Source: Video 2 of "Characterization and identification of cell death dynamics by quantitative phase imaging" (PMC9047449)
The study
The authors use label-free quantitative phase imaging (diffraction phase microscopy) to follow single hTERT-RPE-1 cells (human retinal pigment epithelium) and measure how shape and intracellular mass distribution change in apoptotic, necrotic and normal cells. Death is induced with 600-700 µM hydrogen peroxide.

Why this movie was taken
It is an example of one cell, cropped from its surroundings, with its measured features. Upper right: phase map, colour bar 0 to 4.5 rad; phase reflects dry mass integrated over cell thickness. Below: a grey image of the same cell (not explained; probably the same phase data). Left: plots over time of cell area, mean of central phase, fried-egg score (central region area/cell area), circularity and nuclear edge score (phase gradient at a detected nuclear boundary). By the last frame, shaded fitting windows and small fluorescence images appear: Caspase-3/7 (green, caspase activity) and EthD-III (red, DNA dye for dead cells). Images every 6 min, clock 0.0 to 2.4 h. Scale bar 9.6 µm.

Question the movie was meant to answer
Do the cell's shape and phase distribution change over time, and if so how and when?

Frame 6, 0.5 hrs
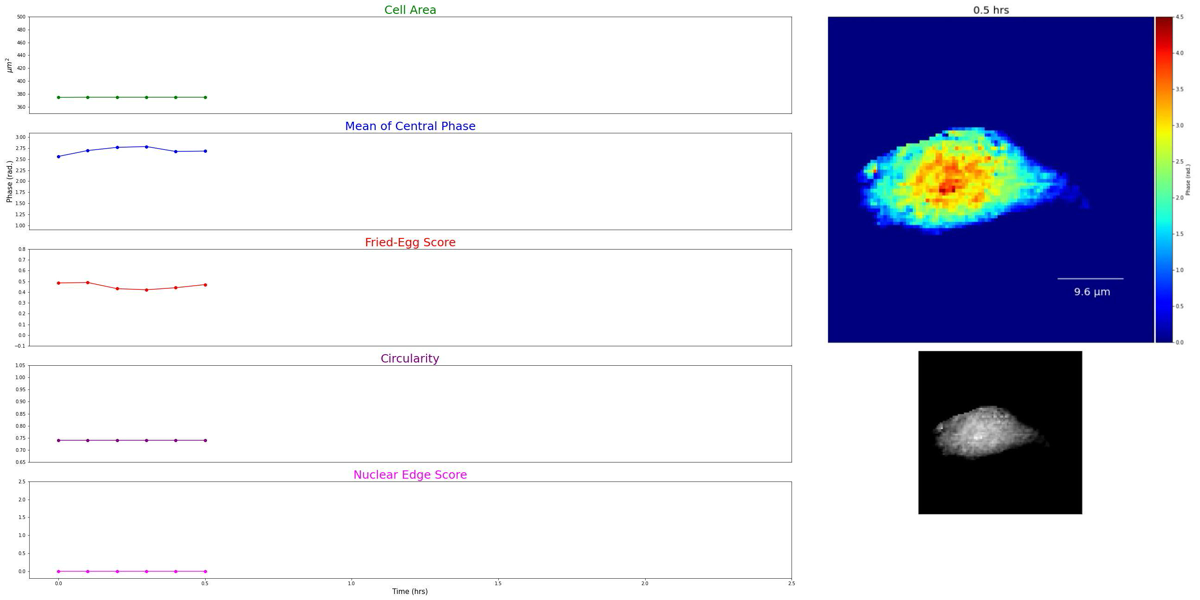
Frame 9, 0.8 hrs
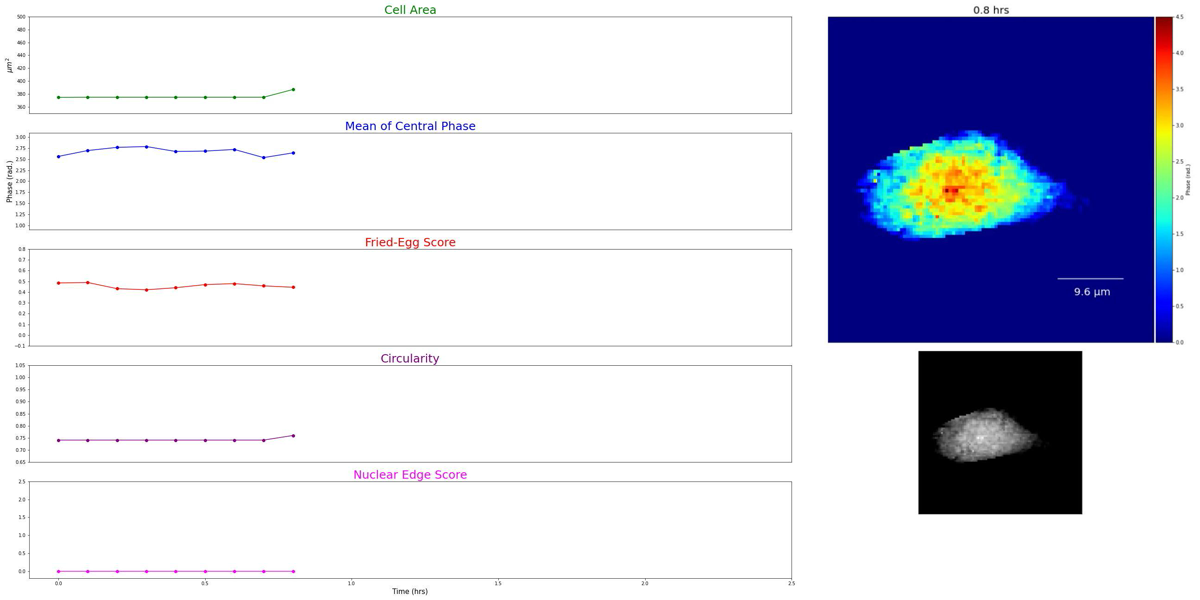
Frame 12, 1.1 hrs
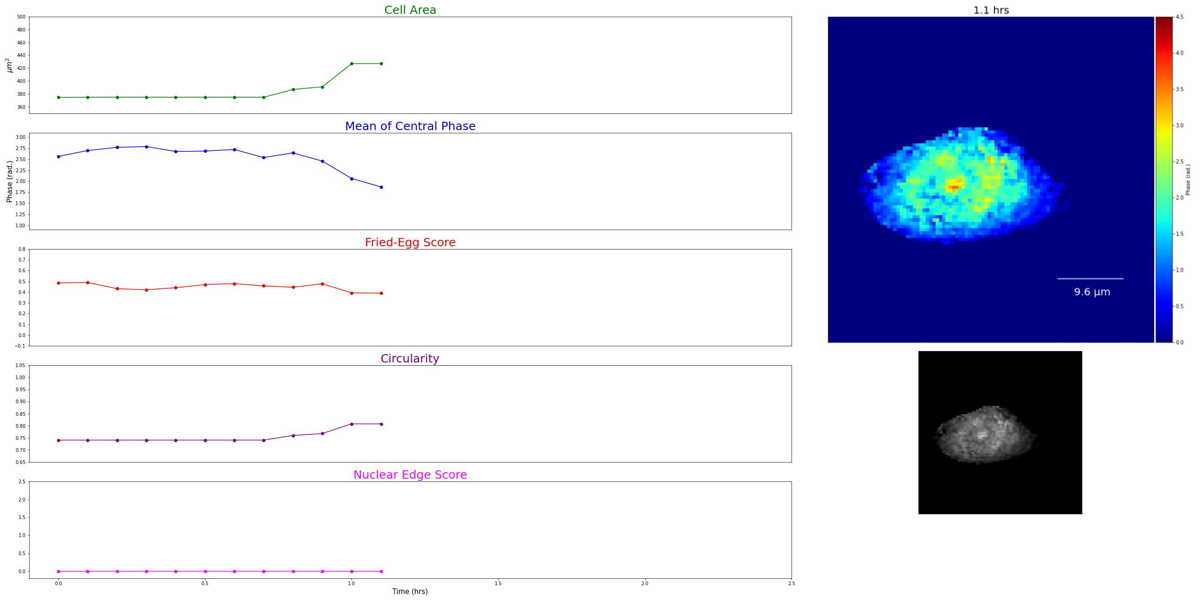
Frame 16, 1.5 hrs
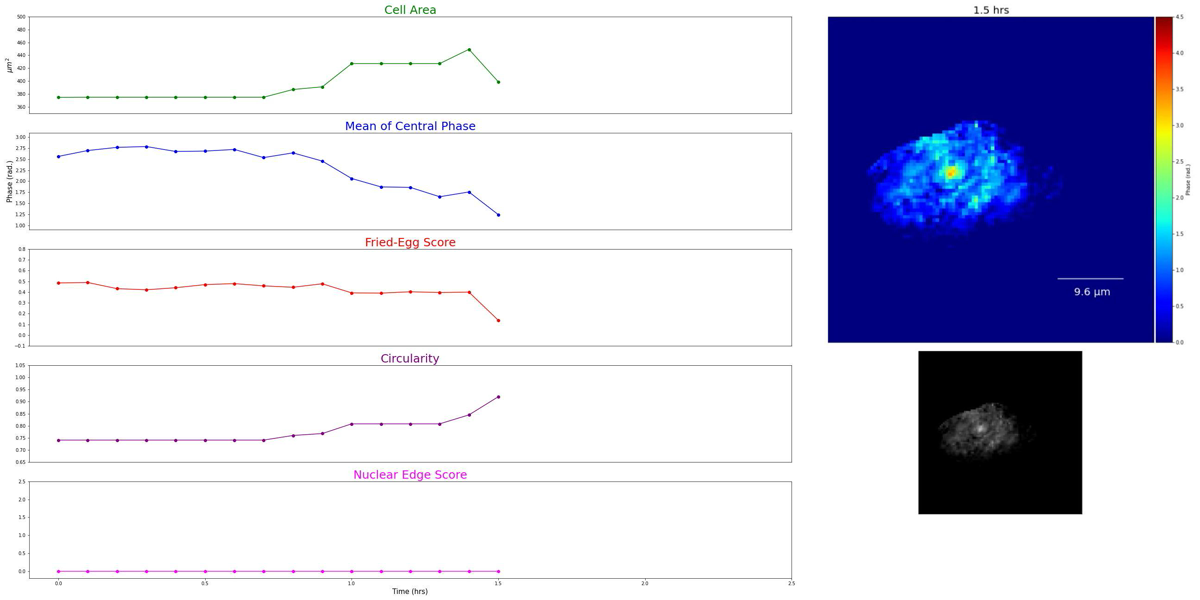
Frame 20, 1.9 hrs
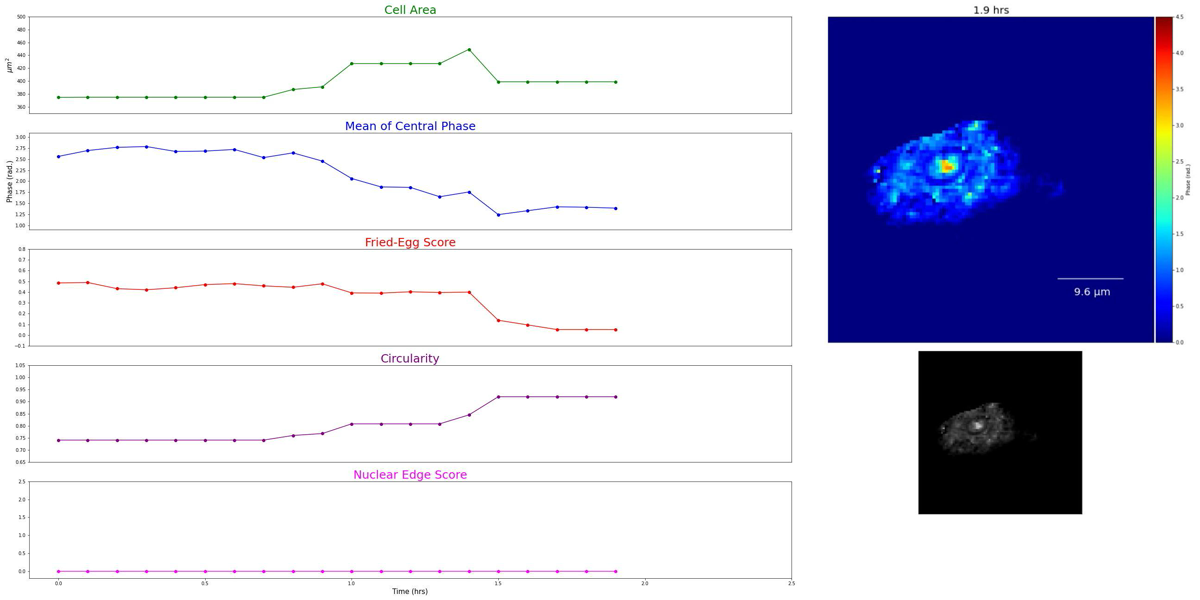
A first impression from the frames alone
Dry mass falls in two steps with a near-plateau between them. Seen: central phase falls from about 2.45 to 1.87 rad at 0.9–1.1 h, changes little until 1.4 h, then drops from 1.75 to 1.24 rad in one 6-minute interval as summed phase halves. Established: soluble proteins leave through a breached plasma membrane at rates that depend on opening and protein size. Inference: a first, size-limited or partly repaired breach may be followed by a larger rupture. A simple exponential leak through one hole would not pause and then accelerate. Background offset could contribute, especially to the uniform fall at 1.0–1.1 h, but no recovery follows.

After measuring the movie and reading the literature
A dying cell thins in two uneven steps
One peroxide-killed human cell loses optical thickness in two falls about half an hour apart, but about half of the second fall looks like a shift of the image's zero level, so the apparent halving of cell mass in six minutes cannot be taken at face value.

First, what could not be tested: the movie masks everything outside the cell, so the zero level cannot be read directly; there is one necrotic movie; and no dye was timed. Everything below concerns one cell.

In necrosis the membrane becomes leaky and soluble contents escape. Phase imaging reads this as a fall in optical thickness, roughly proportional to dry mass. The first reader saw two falls with a pause and proposed a small or repaired breach, then a larger rupture.

The displayed falls are there. Summed phase is steady at 642-702 to frame 9, about 500 by frame 12, 440-510 until frame 15, then 240. A staircase fits better than a sigmoid or exponential.

The two falls differ in kind. A leak should remove more phase where the cell is thick; a shifted zero removes the same everywhere. The first fall is proportional, about 20% in one interval. The second combines about 26% proportional loss with a shift of -0.35 rad. Among 37 comparable transitions in intact cells, none shows proportional loss of even 20%, but one shows a shift this large. Simulated pure offset and pure loss both miss the observed pair of values; a mixture matches.

Several measurements weaken the second step. Its drop is nearly uniform from core to rim, whereas the first was graded. With the nucleolus removed, thick-minus-thin contrast falls from about 0.8 to 0.5-0.6, but core-minus-mid contrast only from about 0.3 to 0.25, and the slope among thick pixels shows no second fall. A lateral jump of about 1 µm and a ring round the nucleolus suggest that position or focus changed, and the mask appears to be reused between frames. A rim truly richer in soluble material could also imitate an offset. So a further loss is probable, a halving is not established, and a genuine two-step loss is about even.

The paper plots this curve in Fig. 5, fits one sigmoid and does not discuss steps. Of two other necrotic cells in Fig. 3, neither shows a clear staircase. The apoptotic and normal movies do not show it.

Staged permeability is known: small-dye entry and protein release can separate, and H2O2 necrosis depends on swelling-activated NINJ1. What is left as new is one possible label-free staircase. Raw phase images with a cell-free reference would settle it.

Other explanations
1. Two biological stages, a size-limited breach then larger rupture. For: two-step scale curve preferred; area rises 391 to 449 µm² before the second fall and drops to 399 at it, as swelling then collapse would give. Against: no timed dye; contrast shows mainly one step; n = 1; 0 of 2 other plotted necrotic cells show a clear staircase. About 25% (this is one reading of the proportional part of the mixture above).
2. Second step almost entirely a baseline or reconstruction shift. For: near-uniform drop across zones; offsets to -0.40 rad in controls. Against: offset alone fits worse (nll -28.3 vs -44.9); simulated pure offset gives b no lower than 0.85; no recovery. About 10%.
3. Focus or lateral shift plus mask handling. For: 0.8-1 µm registered displacement at 15->16, dark ring round the nucleolus in frames 16-20; area is constant over runs of frames and then jumps, so the mask seems reused (inference); fried-egg 0.40 to 0.14 shows the central region was redefined. Against: refocusing should redistribute phase, not halve its sum. About 5% as main cause, likely contributing.
4. Membrane repair explaining the pause: no evidence for or against.

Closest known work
PMC9047449 (opened; source): the same curve, treated as one sigmoid.
PMC10657445 (Dondelinger 2023; passages opened), nearest biology: H2O2-induced necrosis depends on NINJ1, which swelling activates; in secondary necrosis NINJ1 loss cuts LDH release but not Sytox Green, so small and large permeability separate. Population dye assays in mouse cells, no single-cell mass.
PMC6994697 (Vicar 2020; passages opened), nearest method: 3-min phase imaging of lytic death, low density and swelling before rupture; passages read do not describe a two-step mass loss.
PMC10987646 (passages opened): in ferroptosis, early loss of membrane integrity precedes complete rupture.
PMC8720079 (passages opened): gradual, size-dependent permeabilisation, with explicitly no hard evidence for consecutive small and large pores.
PMC6294780 (abstract seen; word search found no match): events preceding rupture in pyroptosis.
Left as new: only a possible label-free staircase of mass loss in one cell.

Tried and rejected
Core/mid/rim medians using each frame's visible outline suggested a large second contrast drop (0.74 to 0.27); fixed registered zones largely removed it (0.48 to 0.39), so I do not rely on it. Uncensored pairwise regression gave a steeper offset (-0.52, slope 0.87), biased by clipping. Offset-only and loss-only models of the second step both fit worse than the mixture. Upper-half slopes were noisy (0.66-1.08 in the normal cell), but they show no second fall. Long-range fits in Video 1 are unreliable once the nucleus condenses. Frozen or exactly repeated frames excluded: all frame differences are non-zero. The scale-bar area was zeroed in the decoded maps and can clip a little cell edge.

